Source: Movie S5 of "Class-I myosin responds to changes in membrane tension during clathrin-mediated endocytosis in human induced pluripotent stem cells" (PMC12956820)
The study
The authors use genome-edited human induced pluripotent stem cells, live imaging and super-resolution microscopy to ask what Myo1E, a motor that can bind both actin filaments and the plasma membrane, does in endocytosis at different membrane tensions.

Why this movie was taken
It belongs to the microaspiration test. A micropipette is attached to the edge of one cell in a colony and suction is applied during imaging to raise membrane tension mechanically. The start of suction is not marked in the frames shown. The pulled cell often lifts out of the TIRF field, so the authors measured surrounding cells. Cells have wild-type Myo1E function, with tags at the endogenous genes. Four panels, left to right: AP2-RFP (endocytic coat; magenta in merge), Dnm2-GFP (dynamin2, scission factor; green), Myo1E-JF635 (HaloTag; cyan), and merge. TIRF shows the membrane near the coverslip. One frame per second, played at 10 fps; printed clock 00:00 to 04:15, read as min:s. Scale bar 5 µm.

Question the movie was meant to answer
Does the amount or distribution of Myo1E near the membrane change when a cell is pulled, and if so, where and when?

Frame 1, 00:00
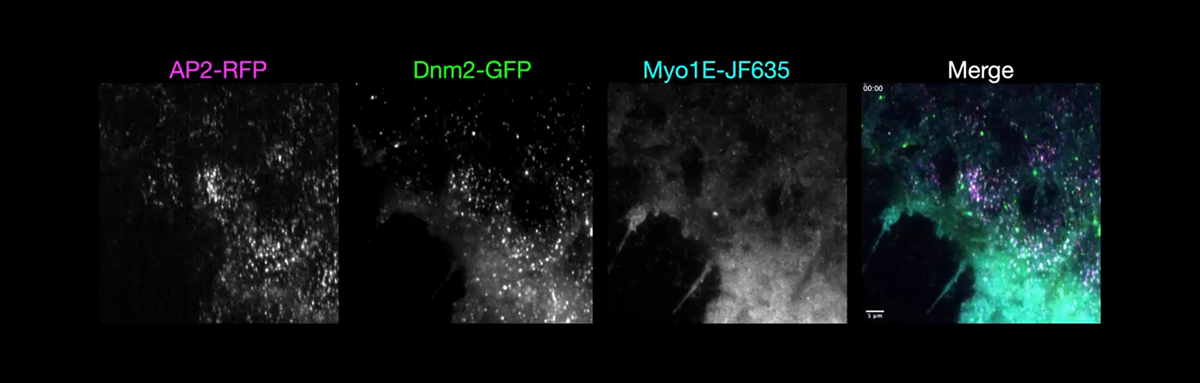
These are stem cells at the edge of a colony, taking up membrane by clathrin-mediated endocytosis. AP2 links clathrin and cargo to the plasma membrane as a coat forms. Dynamin2 gathers as the bud's neck narrows and helps cut it free, while branched actin helps pull the membrane inward. Myo1E binds both membrane and actin, so it could help anchor that network or transmit force to the bud. Higher tension makes membrane harder to bend, and suction will test whether Myo1E's distribution responds.

At this baseline, most AP2 spots carry dynamin2, consistent with sites at different stages of internalization. That includes one dense, AP2-rich cluster set back from the edge, whose spots are tagged about as often as those of other cells, so its coats look competent rather than stalled; a single frame cannot show their lifetimes. Myo1E is mostly a diffuse haze with few distinct spots, suggesting a broad membrane-associated or cytosolic pool near the coverslip. It also fills the thin protrusions reaching into cell-free space, probably retraction fibres or filopodia.

One edge cell is much brighter in Myo1E than its neighbours. Its diffuse dynamin2 is also raised, so closer contact with the coverslip could explain part of this. Since suction onset is unmarked, the difference cannot yet be called a tension response; later changes within each cell will be more telling.

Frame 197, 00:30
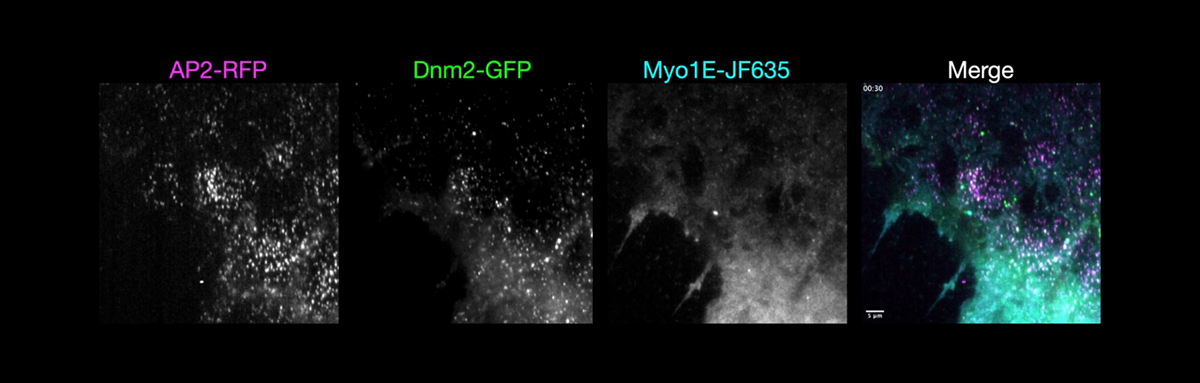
The colony is still in a near-baseline state: Myo1E shows no clear redistribution in 30 s, and the edge cell that began brightest stays brightest. That persistence makes a lasting difference between the cells, in expression or coverslip contact, more likely than a sudden response to suction, though a pull before recording began is not ruled out.

Endocytic sites continue to turn over. The AP2 clusters keep their places while individual dynamin2 spots change: a small group brightens within about 15 s beside the dense AP2 cluster, and an elongated dynamin2 structure in the edge cell fades. Brighter dynamin2 spots in a row near the apparent cell border persist, so they may be long-lived sites or repeated recruitment. The edge cell's diffuse dynamin2 dims without a matching Myo1E loss, which fits bleaching of GFP better than the cell lifting away.

The Myo1E-filled protrusions remodel most: one narrows at its base and another gains a swelling midway, probably from ordinary membrane and actin movement.

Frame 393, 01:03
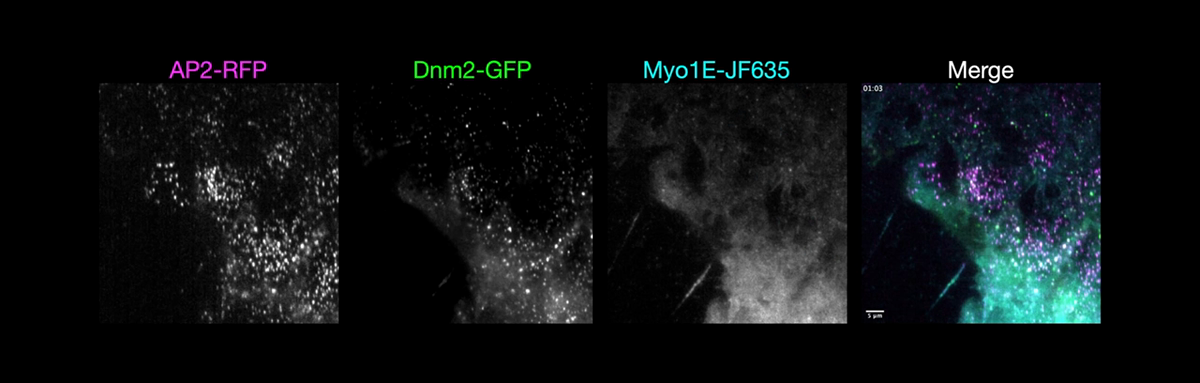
The free edge of the colony is now being pulled inward, the first mechanical event here that could be the suction. From 00:30 to 00:57 the protrusions thin and lose their swellings. Then, within about six seconds, the margin between them retracts into a smooth, taut line, losing its small spikes and leaving straight Myo1E-containing threads on the glass. Their visible ends no longer reach the cell, either because they broke or because the connecting membrane rose out of the TIRF field. This supports retraction fibres under stretch, rather than the ordinary remodelling I suggested earlier, though spontaneous adhesion release could look similar.

Myo1E does not gather at the coats. One bright spot persists to 00:57 and is gone by 01:03, while the brightest cell keeps its strong diffuse signal. At the retracted corner, AP2 spots and diffuse dynamin2 also brighten, so membrane settling closer to the glass or bunching probably explains the local Myo1E signal better than specific recruitment.

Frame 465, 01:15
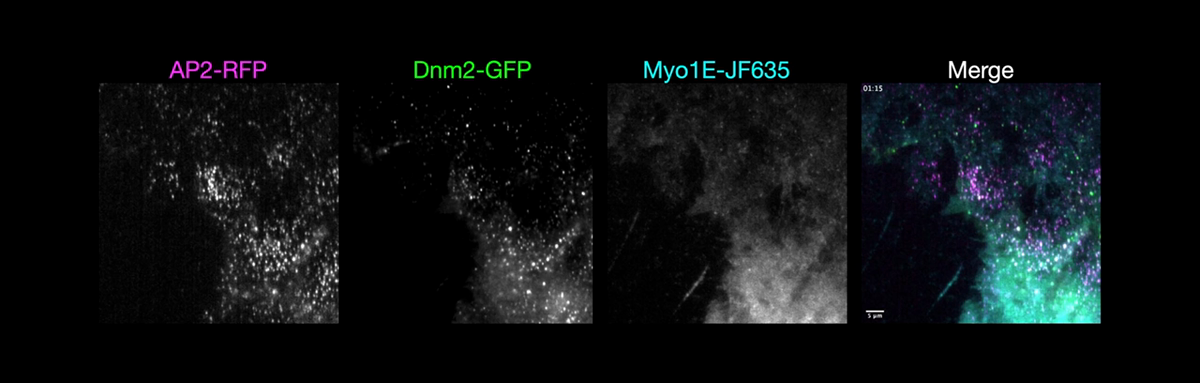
The stretched cell margin gives way. Between 01:05 and 01:07, the thin sheet bridging the concave free edge disappears, while its Myo1E haze and diffuse dynamin2 had changed little just before. Losing a sheet more than 10 µm long this fast fits adhesion release with elastic recoil, or peeling out of the TIRF field, better than ordinary actin-driven retraction. Suction probably drives it, though spontaneous detachment could look similar.

Because Myo1E and dynamin2 vanish together, this is loss of membrane and cytoplasm near the glass, not selective release of Myo1E. AP2 spots at the former corner dim but largely hold their positions, so some coated membrane remains, perhaps of an adjoining cell the sheet had overlapped. The dense AP2 cluster also stays put.

From 01:09, a coat-poor triangular flap containing Myo1E and dynamin2 extends from the new edge, either protruding or settling back onto the glass. The brightest cell keeps its broad Myo1E signal, with no clear gathering at coats.

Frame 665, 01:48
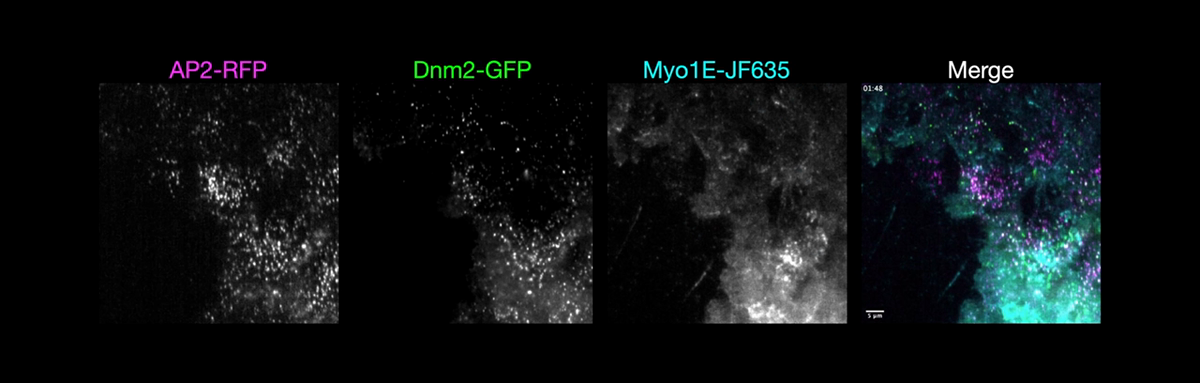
Myo1E now gathers into bright clusters, the first clear redistribution in this movie. In the brightest cell, signal begins to climb at about 01:16, fine spots stand out from the haze by 01:20–01:26, and they intensify and merge into a patch several micrometres wide by 01:37, while spots spread around it. AP2 there declines, so membrane simply settling toward the glass is unlikely. Probably Myo1E is being recruited from its diffuse pool to tensed membrane or newly assembled branched actin.

Dynamin2 joins this patch: new dynamin2 spots appear in it from about 01:25, and by 01:48 many have no AP2 partner, while the cell's diffuse dynamin2 falls. Myo1E is only a few per cent above its surroundings at AP2 spots but about 11% above at dynamin2 spots. The two therefore seem to share a site that is largely not coated pits, perhaps cortical actin. A second patch brightens nearer the free edge, where coats are sparser, and it also gains dynamin2 spots.

The response is uneven and reaches neighbouring cells later, with weaker patches clear by 01:42–01:48, while the dense AP2 cluster gains no Myo1E. Between two of these cells, the corner uncovered when the sheet was lost keeps fading: its Myo1E is nearly gone and its AP2 spots dim in place, as if that cell is lifting off the glass and may be the one pulled. The flap broadens and the edge becomes lobed, suggesting active protrusion. Myo1E's rise about 10 s after the margin's release fits a response to pulling, but does not prove it.

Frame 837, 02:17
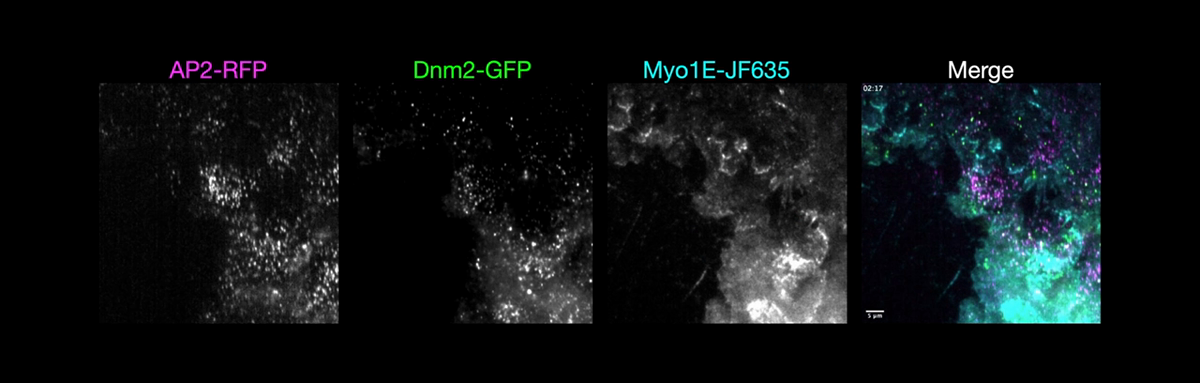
The uncovered corner cell disappears from the membrane zone: its AP2 spots, already dimming, fade in place almost to background by about 02:15, after its Myo1E had gone. Losing coats and cytoplasmic haze together fits the cell lifting out of the TIRF field better than coats being used up, and makes it the likeliest pulled cell, though the pipette is not seen.

Around it, Myo1E recruitment takes a new form. Curved bands and hooks emerge along the lobed margins and apparent cell borders of the neighbours by about 01:57–02:02, then sharpen and brighten through 02:17. Within the brightest cell, the central patch broadens while Myo1E also builds into an arc along its inner side, facing the neighbouring cells.

AP2 forms no matching arcs, and the dense AP2 cluster gains almost no Myo1E. Dynamin2 does not outline the arcs either, but in the central patch its spots coarsen with Myo1E and now largely lack AP2, while the small Myo1E excess at AP2 spots has faded. This argues against the response being mainly reinforcement of coats. Myo1E is probably joining branched actin at ruffles or stressed cell borders, although actin is not labelled, and folded membrane could add to the thin bands. Finger-like Myo1E-containing extensions also become clearer in the gap beside the dense AP2 cluster, consistent with protrusion.

Scission rates cannot be judged here. The build-up over tens of seconds suggests active cortical remodelling rather than instantaneous elastic stretch.

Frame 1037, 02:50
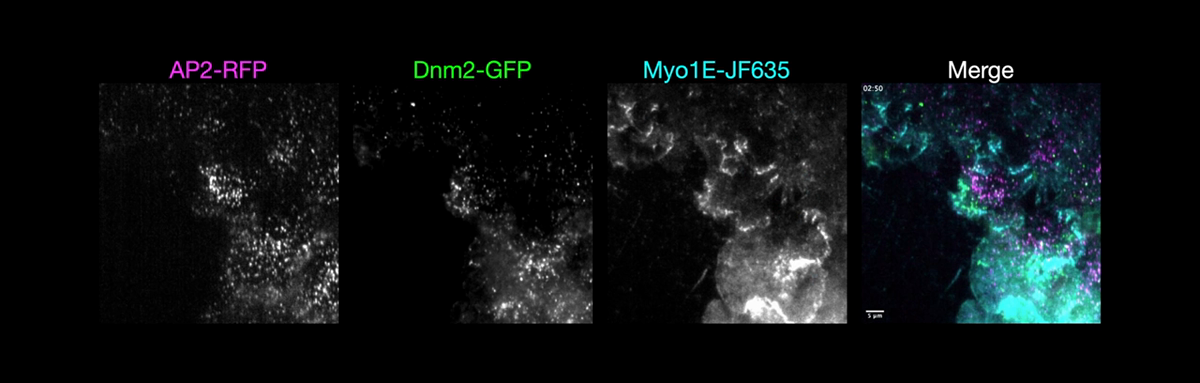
Myo1E is consolidating at cell edges, and at one of them dynamin2 joins it. In the lobe beside the dense AP2 cluster, both proteins brighten from about 02:28–02:33 and build into clustered spots along the outer rim by 02:50, while AP2 shows no matching rise. The pairing seen in the brightest cell's patch thus recurs in another cell, and in the patch itself dynamin2 gathers into coarse clumps that lack AP2. Myo1E is reported to interact with dynamin (cited in PMC3863413), and in other cells dynamin2 is enriched in advancing lamellipodial actin (PMC3978067), so joint recruitment to cortical actin is plausible, though closer contact with the glass could raise both signals in the lobe.

Elsewhere Myo1E gathers without dynamin2: curved bands sharpen in the lobes farther along the colony edge, and a band strengthens where the dynamin2-rich lobe meets the brightest cell. That cell spreads slightly and rounds, gaining a thin, smooth Myo1E rim, probably cortex beneath a spreading or swelling edge. Its central patch persists, so the response is sustained rather than a brief pulse.

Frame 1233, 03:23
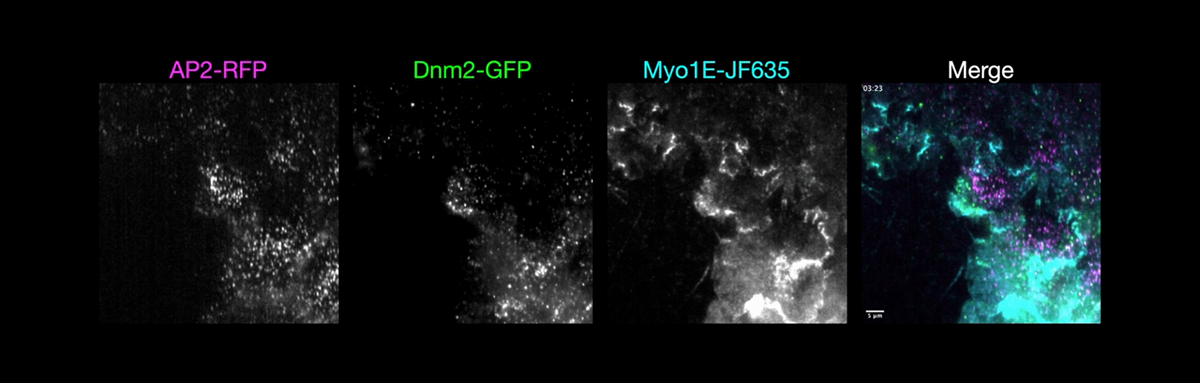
The brightest cell goes on spreading while its Myo1E concentrates farther back. Its free edge creeps outward by about 1 µm from 02:50 to 03:23, and the margin becomes straighter and thinner as the smooth, rounded rim breaks up. At the corner nearest the dynamin2-rich lobe the edge barely moves into the gap, and a thin Myo1E-containing thread reaches out from it, a filopodium or retraction fibre. Just behind the corner Myo1E and dynamin2 dim locally while AP2 holds, which fits a thin or slightly lifted part of the edge.

In the same cell, the central patch condenses into a thick, branching band continuous with the inner arc, with dynamin2 clumps inside it. Myo1E is therefore not simply following contact with the glass; probably it stays bound to a reorganizing actin cortex.

In the dynamin2-rich lobe, Myo1E thickens into a more continuous rim and dynamin2 keeps rising with it, by about a fifth each, although dynamin2 stays punctate. The two are thus co-recruited but not arranged identically, and AP2 again adds little there. The dense AP2 cluster remains Myo1E-poor, favouring a cortical response over a general coat response.

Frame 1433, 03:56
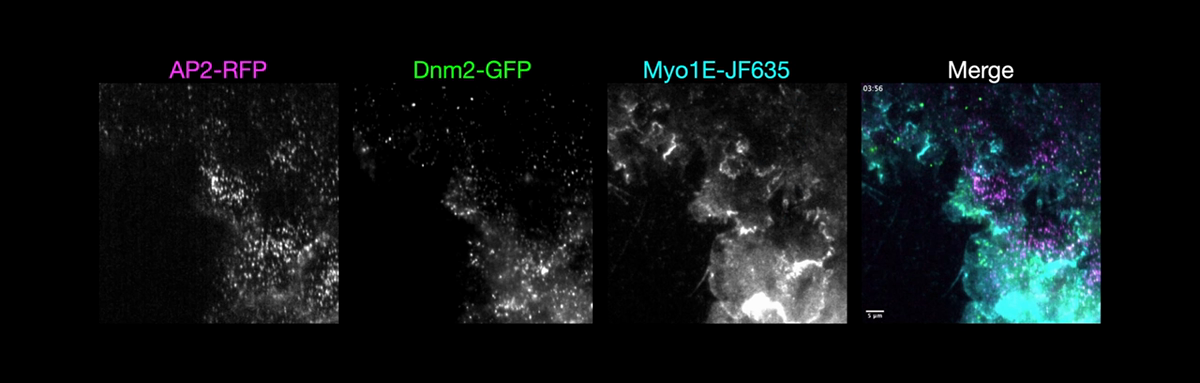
The brightest cell spreads faster at one corner: having crept outward until now, its edge moves about 4 µm into the gap toward the dynamin2-rich lobe and, by about 03:39, regains a smooth, rounded Myo1E rim that holds to 03:56. Dynamin2 spots gather just behind this edge with little matching AP2, so they may mark actin-rich cortex or adhesions rather than coats.

Meanwhile, Myo1E begins to leave some of its assemblies. The central patch loses its broad, branching form and narrows to a band, while the inner arc breaks into pieces, even as the haze in the rest of the cell brightens a little. This may be Myo1E returning to a diffuse pool, though the cell's dynamin2 and AP2 haze rise too, so closer contact with the glass could contribute. In the dynamin2-rich lobe, the thick rim loosens into a fainter, fringed sheet that extends outward, and dynamin2 drops from about 03:40 with it. Bands farther along the colony edge stay sharp and the second patch of the brightest cell still brightens, so uniform bleaching cannot explain this; local actin turnover probably releases Myo1E. In spreading fibroblast-like edges elsewhere, Myo1E likewise accumulates and disperses as the lamellipodium cycles (PMC3863413). Coated areas outside the remodelling barely change, again separating it from coat number.

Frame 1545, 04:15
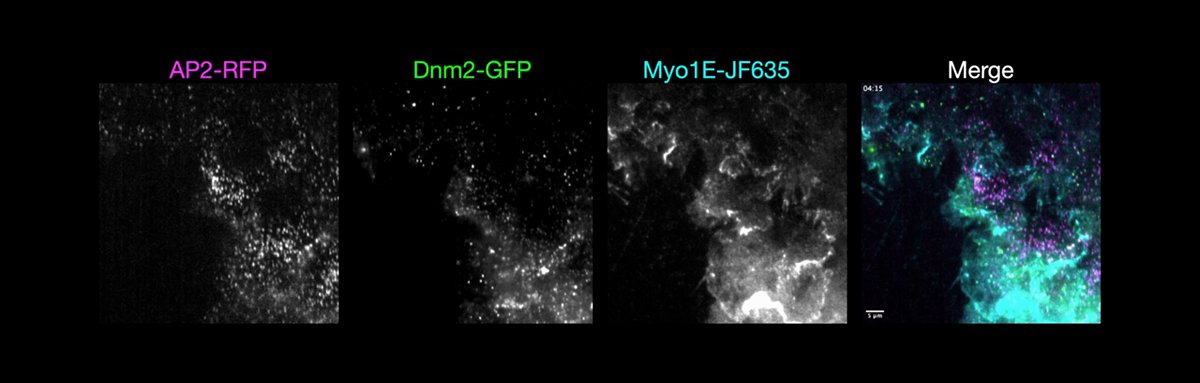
Myo1E keeps leaving the brightest cell's central assembly. From about 04:02 the band thins, and by 04:15 its outer end has broken into separate spots while a slimmer strand remains toward the inner arc. The very bright second patch in the same cell holds, as do the contact with the dynamin2-rich lobe and the sharp band farther along the colony. Loss is therefore local, fitting actin turnover better than a general fall in tension or bleaching.

The cell's free edge stays spread, but its Myo1E rim weakens and dim areas open behind it, probably where membrane thins or lifts. In the lobe, dynamin2 fades as Myo1E does; it holds or rises in other cells, so bleaching alone does not explain the loss and the shared assembly is probably coming apart. At the same time more dynamin2 spots coincide with AP2 again than at 02:50, though not as many as at the start.

The main AP2 fields, including the dense cluster, are still in place, but the coats of the uncovered corner cell have not come back. Overall, Myo1E redistributed from haze into cortical patches and bands beginning about 10 s after the margin gave way, persisting for minutes unevenly across cells. This supports a response to pulling, but without a marked suction onset or a tension readout, it cannot prove the cause.

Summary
Stem cells at a colony edge internalize membrane at AP2-marked coats, most of them carrying dynamin2. Myo1E can link membrane to actin, and at 00:00 it was mostly haze, strongest in one edge cell.

By 01:03 the free margin had retracted taut, leaving Myo1E-containing threads on the glass, and at 01:05–01:07 the bridging sheet vanished, through detachment or peeling from the TIRF field. The corner cell it uncovered then faded, Myo1E first and AP2 by about 02:15, probably lifting off the glass. From about 01:16, Myo1E in the brightest cell rose and gathered into a patch that also collected dynamin2 spots without AP2. Bands appeared along neighbouring margins and apparent borders by about 02:00, sharpening through 03:23, and a lobe gained both proteins from about 02:30. The brightest cell's edge spread steadily.

By 04:15 the central band had fragmented and the lobe had faded, while a second patch and a distant band stayed bright. Probably Myo1E and dynamin2 joined a remodelling actin cortex, then left parts of it as that cortex turned over.

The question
Largely answered for where and when. Myo1E's distribution clearly changes: haze at 00:00 and 01:03 becomes patches and bands at 02:17 and 03:23, still present but uneven at 04:15. Signal begins to rise in the brightest edge cell about 10 s after the margin gave way, then in neighbours over roughly the next 5–30 s, on both sides of the cell that faded. Field-wide Myo1E signal dips as the sheet is lost, then ends about 15% above its start, while the patch rises by more than 80%; so this is mostly redistribution. AP2 shows no matching rise, making simple settling onto the glass an unlikely explanation. Coats are not the main target: Myo1E is at most about 6% above its surroundings at AP2 spots, briefly before 01:50, but about 10% above at dynamin2 spots thereafter.

The cause remains unproven, because suction onset, the pulled cell and tension are not shown. This movie has no unpulled control, but in the study's Movies S1 and S6, of unpulled cells without hypotonic shock, Myo1E contrast does not rise over five minutes.

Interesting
1. Dynamin2 shifts from AP2 spots to Myo1E assemblies: in the central patch its overlap with AP2 falls steeply between 01:15 and 02:50 and partly recovers by 04:15, while the cell beside it changes little. Dynamin2 may join cortical actin, as in lamellipodia (PMC3978067), or clathrin-independent uptake. The shift is fairly sure, its function uncertain. Test by labelling actin and cargo, and deleting Myo1E's SH3 domain.

2. The dense AP2 cluster stays Myo1E-poor while its surroundings gain Myo1E, although its coats carry dynamin2 like others. It may lie under a region poor in branched actin. The contrast is clear, the explanation a guess. Test with coat lifetimes, actin imaging and Arp2/3 inhibition.

3. Myo1E builds over tens of seconds, cell after cell, more slowly than elastic recoil. Pulling may signal through junctions or calcium, or tension may reach each cell at a different rate. The delay is clear, true spread less so. Test with timed suction, tension and calcium reporters, and junction disruption.

